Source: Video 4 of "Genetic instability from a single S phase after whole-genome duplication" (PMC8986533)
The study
The authors make diploid human RPE-1 cells tetraploid by mitotic slippage, cytokinesis failure or endoreplication, and compare these newly formed tetraploid cells with diploid ones during the first interphase, including how they replicate their DNA.

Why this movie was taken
It is the tetraploid half of a pair (Video 3 is the diploid) in the live imaging of DNA replication. The cell stably expresses a PCNA chromobody (a TagRFP-tagged probe for endogenous PCNA, displayed in cyan); foci of signal mark active replication sites. No drug to lengthen G1 was used (that is Videos 5 and 6). The method used to make this cell tetraploid is not stated for the movie. Spinning-disk stacks, 0.5 µm z-steps, one every 15 min; 3D views were handled in Imaris. One main panel, with a small overview box at top right (its purpose is not explained). Scale bar 5 µm. No clock is visible in the frames supplied; many file frames are repeats.

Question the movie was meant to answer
How do the number, size and timing of PCNA foci change through S phase in a tetraploid nucleus?

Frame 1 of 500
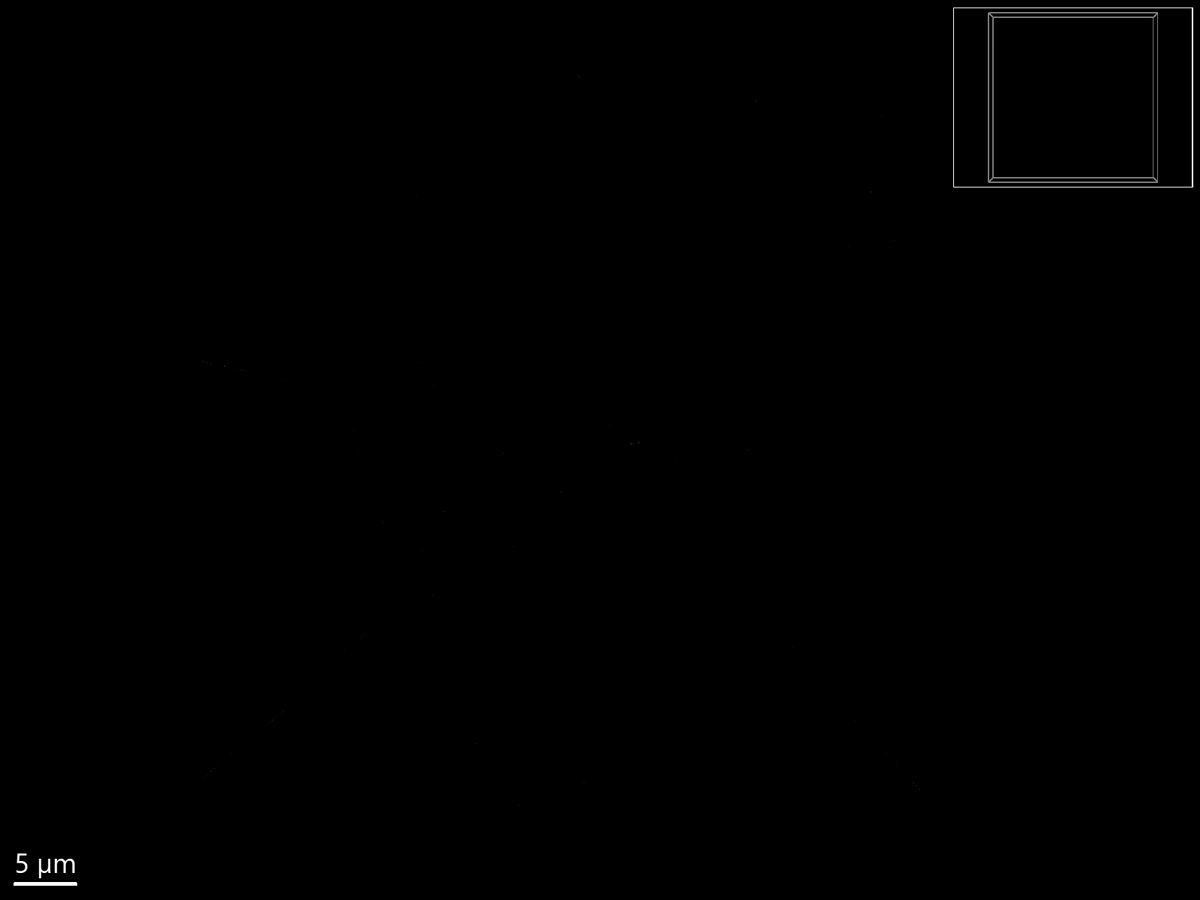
The system is the nucleus of a human RPE-1 cell that has just doubled its genome and must now copy twice the usual DNA in one S phase. PCNA is the ring-shaped clamp that encircles DNA and tethers polymerases at replication forks. The chromobody binds the cell's own PCNA, so the probe gathers into foci wherever many clamps are loaded, each focus usually a cluster of forks rather than a single one. In diploid cells, G1 is when origins are licensed by loading MCM helicases; S-phase kinases then fire them in a timed programme, typically many small foci early, then perinuclear and perinucleolar sites, then fewer, larger foci in late heterochromatin. The test is whether a tetraploid nucleus scales up its foci and keeps that timing, which depends on whether it made enough replication factors during G1.

At present the nucleus shows no organised replication: only a few barely detectable specks appear, with no pattern filling a nuclear volume. The cell is therefore probably in G1, with PCNA unloaded and diffuse. The display evidently hides any diffuse pool, so the nuclear outline cannot be seen, and the dark field cannot by itself separate G1 from another non-replicating state.

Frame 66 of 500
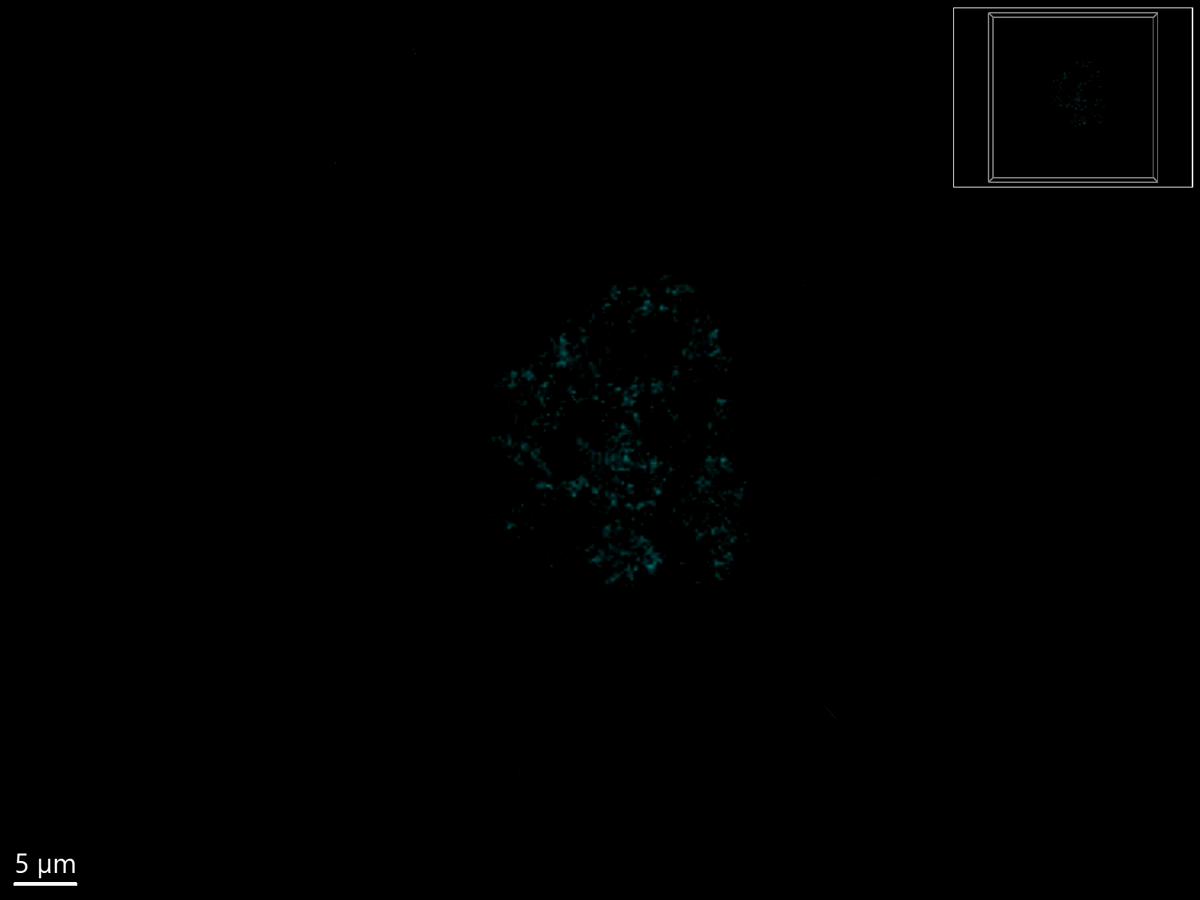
The nucleus has entered S phase: loaded PCNA now marks replication sites through its whole volume, which supports the earlier G1 reading. Scattered, separate foci appeared about half an hour into the movie, then over the next two hours they became more numerous and crowded, especially in the interior and toward one end. They now fill a nucleus roughly 20 by 25 µm.

Rising S-phase kinase activity is probably firing licensed origins in growing numbers, each recruiting clamps. Many small, dispersed foci fit an early-S pattern in open chromatin, and the rounded gaps they avoid are probably nucleoli. The gradual build-up suggests that origins did not all fire together. Scarce firing factors in a nucleus with doubled DNA could cause this, but so could the ordinary replication programme; only the diploid comparison can separate them.

At most five tiny marker spheres appear at any time point. They are most likely drawn by the analysis software on PCNA foci that pass its threshold rather than a damage signal, and they miss nearly all of these small early sites.

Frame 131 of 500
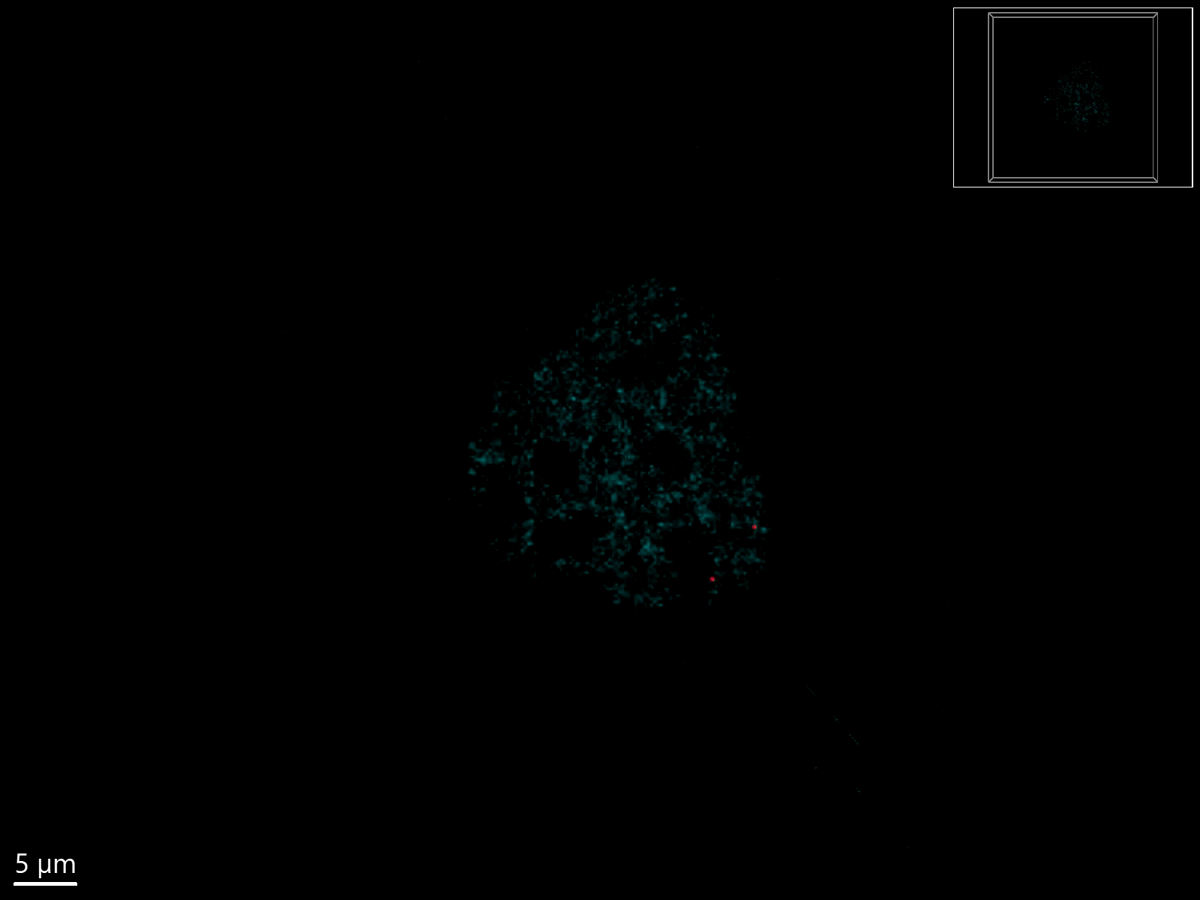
The tetraploid nucleus is still in early-type S phase and is replicating at more sites. Over two and a half hours, PCNA foci have gone from patchy clusters separated by empty areas to a finer, more even mesh, filling in areas that were sparse, such as the tapered end. The individual foci have not become larger.

In other mammalian cells, a focus typically lasts about an hour or less before its forks finish and the clamps unload. Many of these foci are therefore probably new, as origins fire in neighbouring domains while earlier sites finish; single foci cannot be tracked at 15-minute steps. The rounded gaps persist, with no bright perinucleolar rims or large late-type foci, so the programme has not visibly moved on to heterochromatin.

The area containing foci has widened to about 23 by 25 µm, which could reflect nuclear growth, flattening or replication reaching the periphery. The marker spheres still flag no more than two sites at once, so hardly any focus yet stands out from the mesh.

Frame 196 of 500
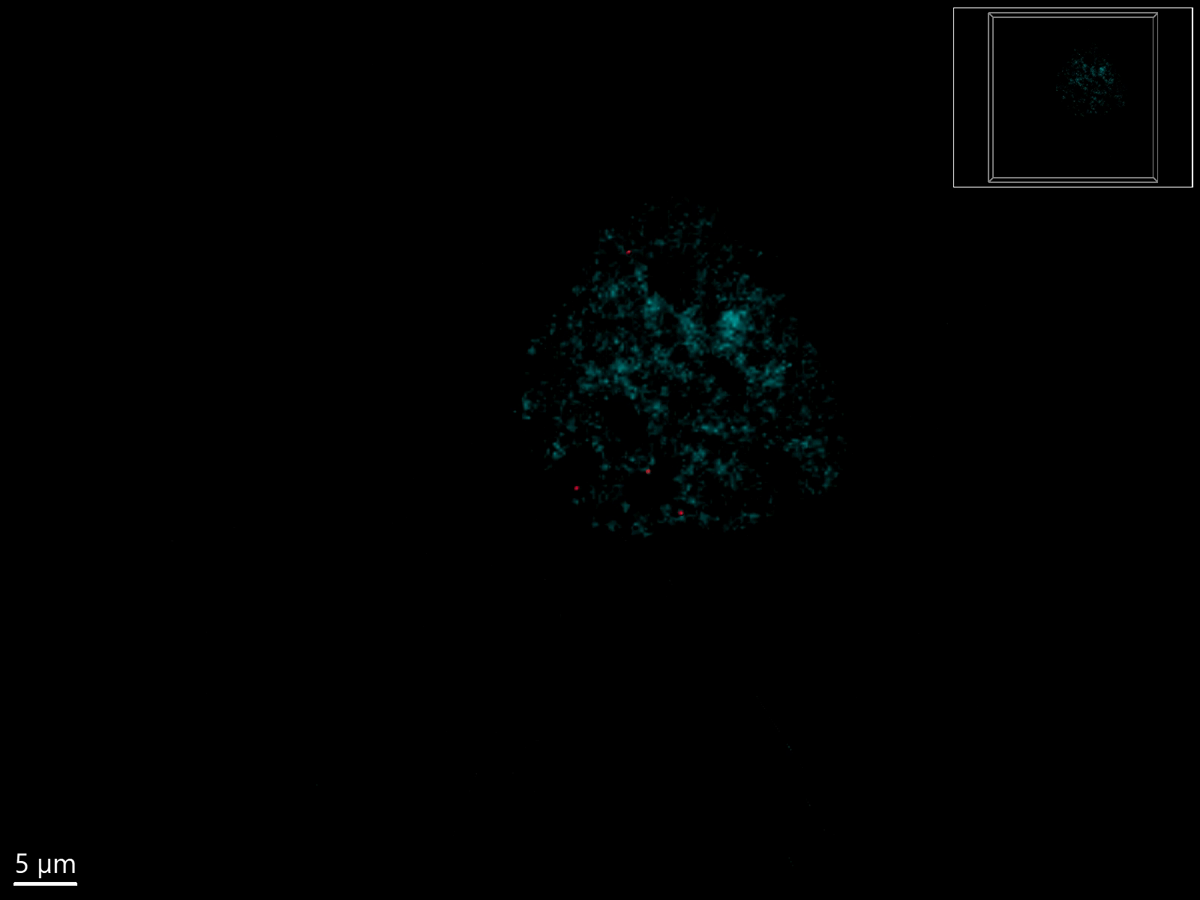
The nucleus is still replicating throughout its volume, but its activity is becoming uneven. Over two and a half hours, PCNA signal first thickened across the interior, then concentrated into patches where small foci merge. The strongest patch, in the tapered half beside the rounded gaps, became prominent only at the end, while the opposite half now holds sparser, more separate foci.

More clamps are probably loaded per region as neighbouring origins fire together and forks cluster, while some earlier domains finish. This could be the start of a shift toward mid-S phase. However, the patches are loose groups of small foci, without continuous rims around the presumed nucleoli or compact late-type foci. Greater local nuclear thickness or rising probe and PCNA levels could also strengthen the signal, though a general rise alone would not explain the unevenness.

The nucleus has shifted position, and its foci now span about 24 by 25 µm, consistent with little or slight growth. The marker spheres flag at most four sites, so the patches are dense rather than built around a few dominant foci.

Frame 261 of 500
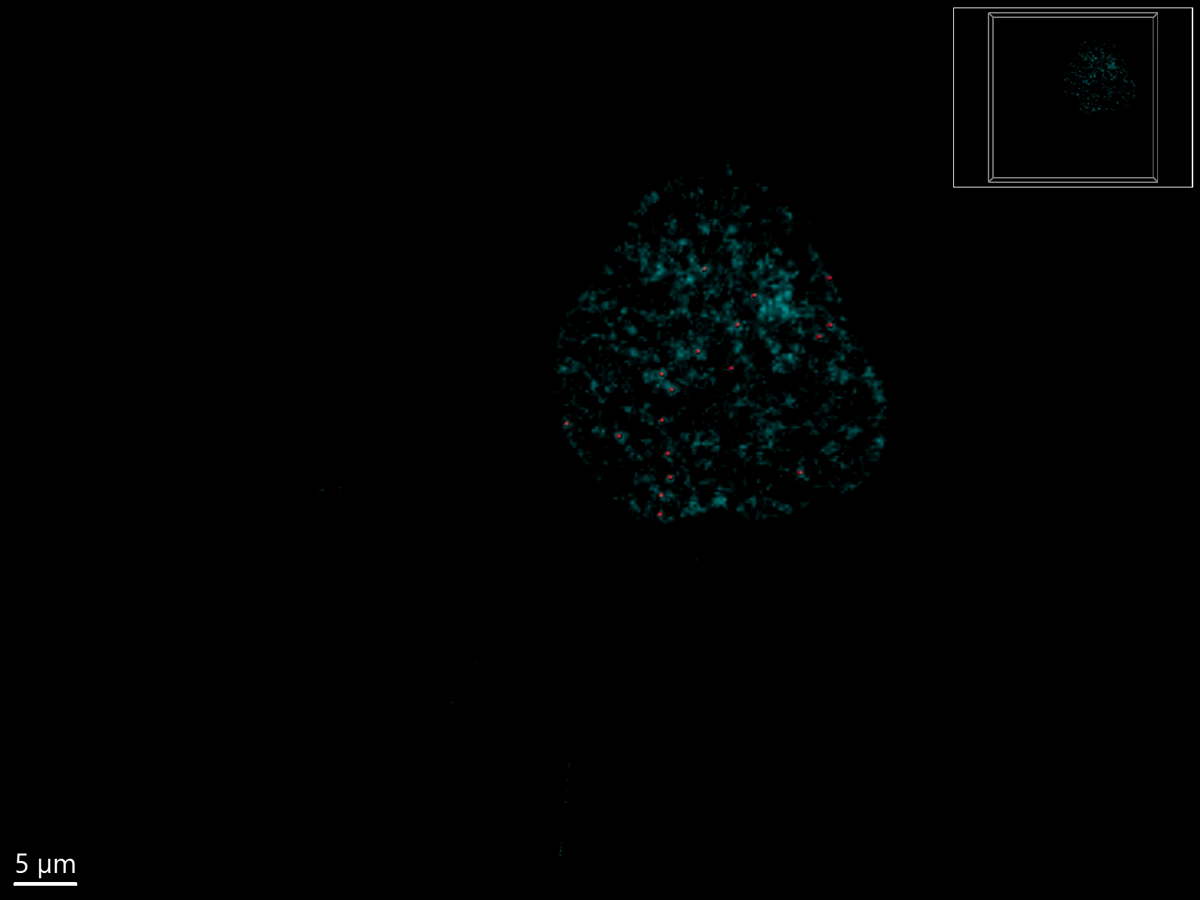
The nucleus is still in S phase, and its replication is probably starting to shift from the early pattern toward mid-S. Over two and a half hours, the dense PCNA patch in the tapered half persisted while its surroundings changed, brightest midway, then loosened in the last time points. Single foci in other mammalian cells typically finish within about an hour, so the patch probably stayed bright because neighbouring origins fired in succession there. Meanwhile, foci elsewhere became slightly more distinct, and they now trace much of the nuclear edge, especially the broad end, which was sparse. Later-firing origins near the lamina, where much later-replicating chromatin lies, are probably loading clamps.

Perinucleolar rims and a few large late foci are still missing, so the change is partial. A flatter nucleus could also sharpen the edge; the foci now span about 26 by 27 µm.

The sites flagged by marker spheres rose from four to about eighteen, all within the nucleus and mostly on stronger PCNA signal. Small parts of the mesh are therefore beginning to stand out as discrete foci; the spheres report PCNA, not replication stress or damage.

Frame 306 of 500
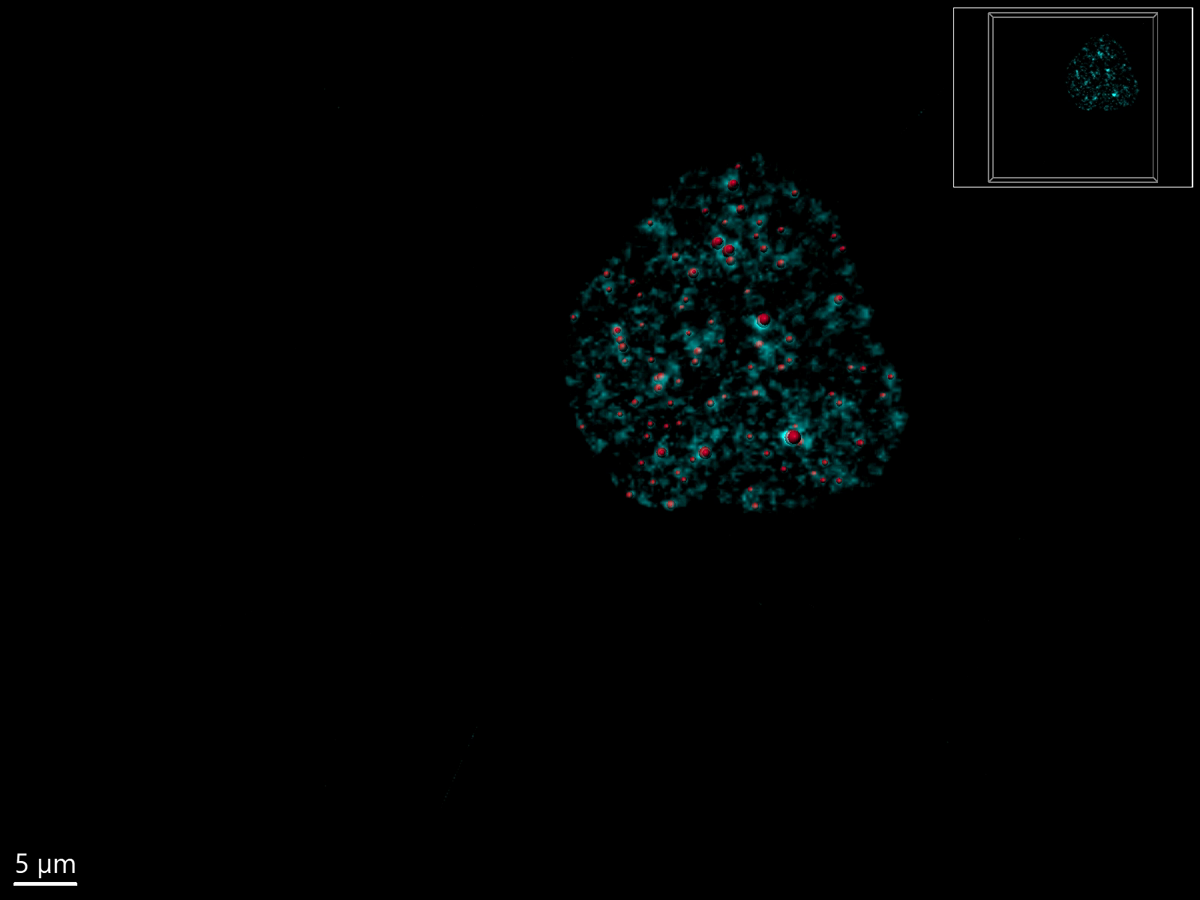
The nucleus is probably moving from mid-S phase toward a later pattern, concentrating its replication machinery into larger, stronger sites while many small ones persist. Over an hour and three quarters, the dense patch in the tapered half broke up and compact strong foci emerged. One near the tip of the tapered half stood out early and had shrunk by the end, one in the broad half built up over several time points, and another near the centre became prominent only at the end. Late-firing origins in compact chromatin are probably firing in clusters, loading many clamps in one place. Stalled forks or slow clamp unloading could also enlarge foci.

PCNA signal also rose across the whole nucleus and along its edge, but mostly in a single 15-minute step that lifted the faint haze more than the foci. So abrupt and uniform a rise is more likely an imaging change, or more unbound PCNA, than simultaneous origin firing.

The mixture of small and large foci suggests that domains are not switching together; whether this exceeds diploid asynchrony is untested here. Sites flagged by marker spheres rose from about eighteen to nearly ninety, a few of them much larger, which supports focal concentration, though the step in signal may have helped some foci pass the threshold. The nucleus measures about 26 by 28 µm, at most slightly larger, so it is not simply spreading.

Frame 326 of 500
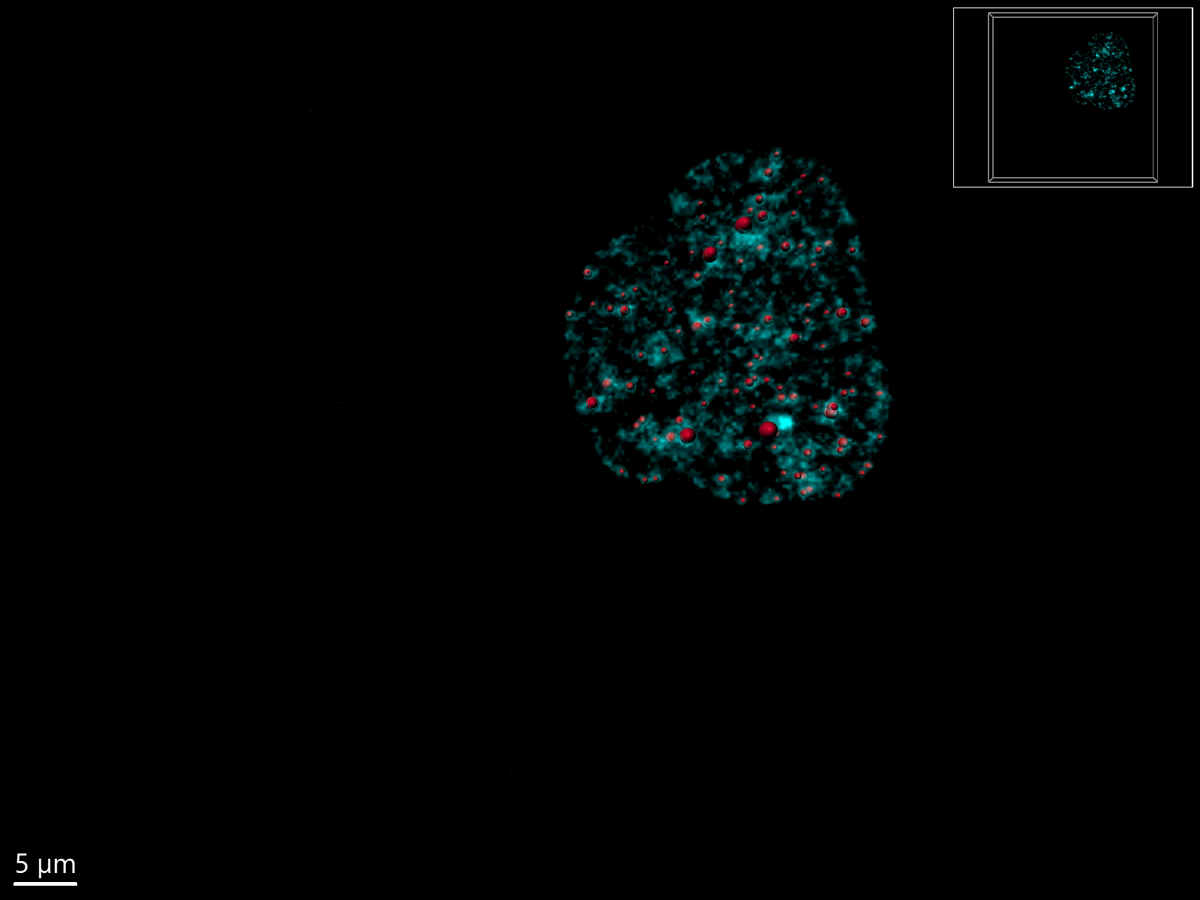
The nucleus is still between mid and late S phase, and its strongest replication sites are being replaced while a fine background of small PCNA foci continues. Over at least 45 minutes, the strong focus near the centre held for a few time points and then faded, probably as its forks finished and released their clamps. Meanwhile, two strong sites appeared in the tapered half, where PCNA had thickened again. The strong site in the broad half weakened, then an exceptionally intense focus appeared in the same region. New neighbouring origins could have fired there, or replicating domains could have moved together; such a brief return at 15-minute sampling does not show one site restarting.

Small foci remain abundant, so this is not yet the sparse pattern expected at the end of S phase. The nucleus has developed indentations on one side without clear growth, probably from cytoskeletal forces or cell movement, and these could shift foci relative to one another.

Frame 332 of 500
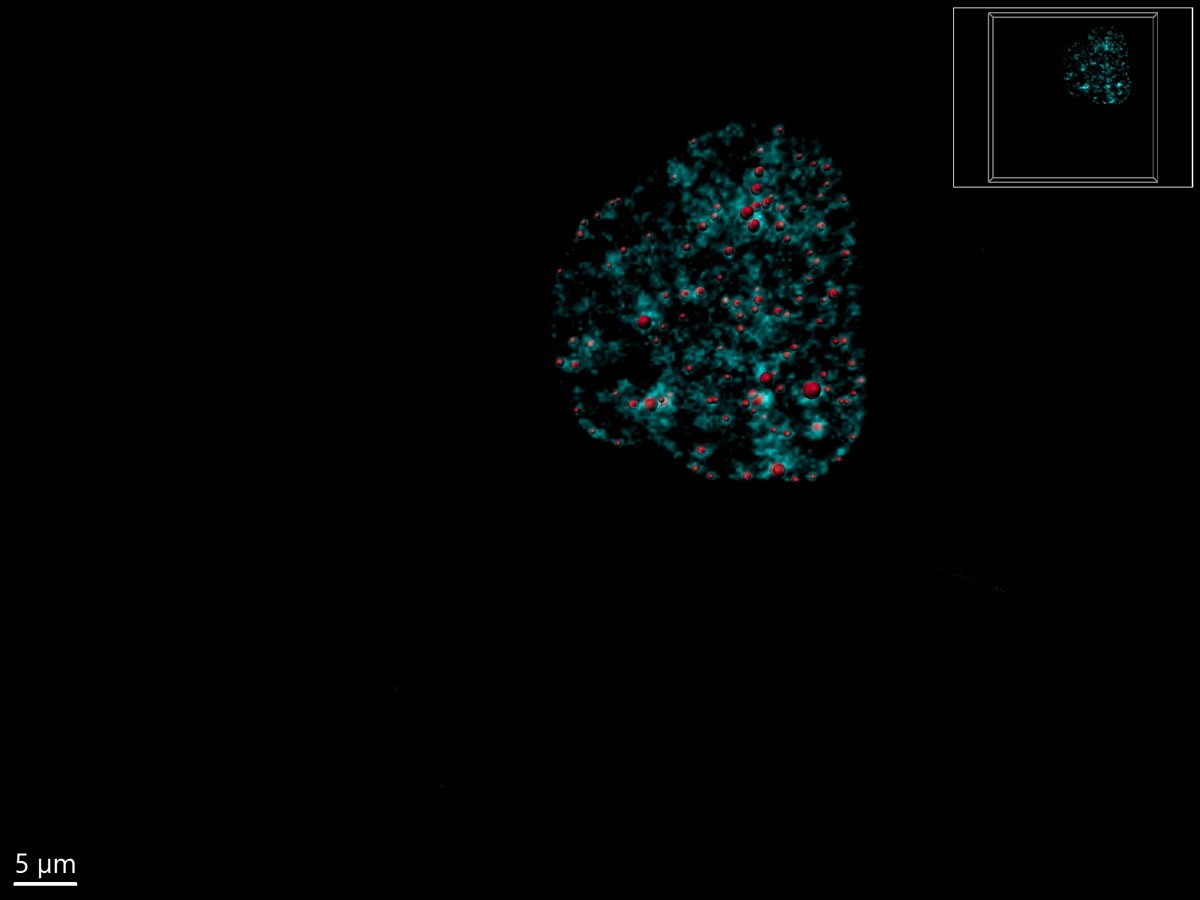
The nucleus remains between mid and late S phase, and its strongest replication is now spread over several sites rather than dominated by one. The exceptionally intense focus in the broad half has dimmed, but after allowing for the nucleus's shift of a few micrometres, PCNA signal remains at about its position. It therefore probably released some clamps as forks finished, though movement between focal planes or display thresholding could also weaken it. Nearby, a modest site toward the edge has become the largest marked focus, and another has strengthened at the rim. In the tapered half, a cluster of medium foci replaces the two largest.

Such staggered strengthening and fading probably reflects late domains firing and finishing on separate schedules. Numerous small foci persist, so the genome is not close to fully copied. The nuclear outline is smoother on two sides without clear growth, suggesting that the earlier indentations were partly reversible deformation.

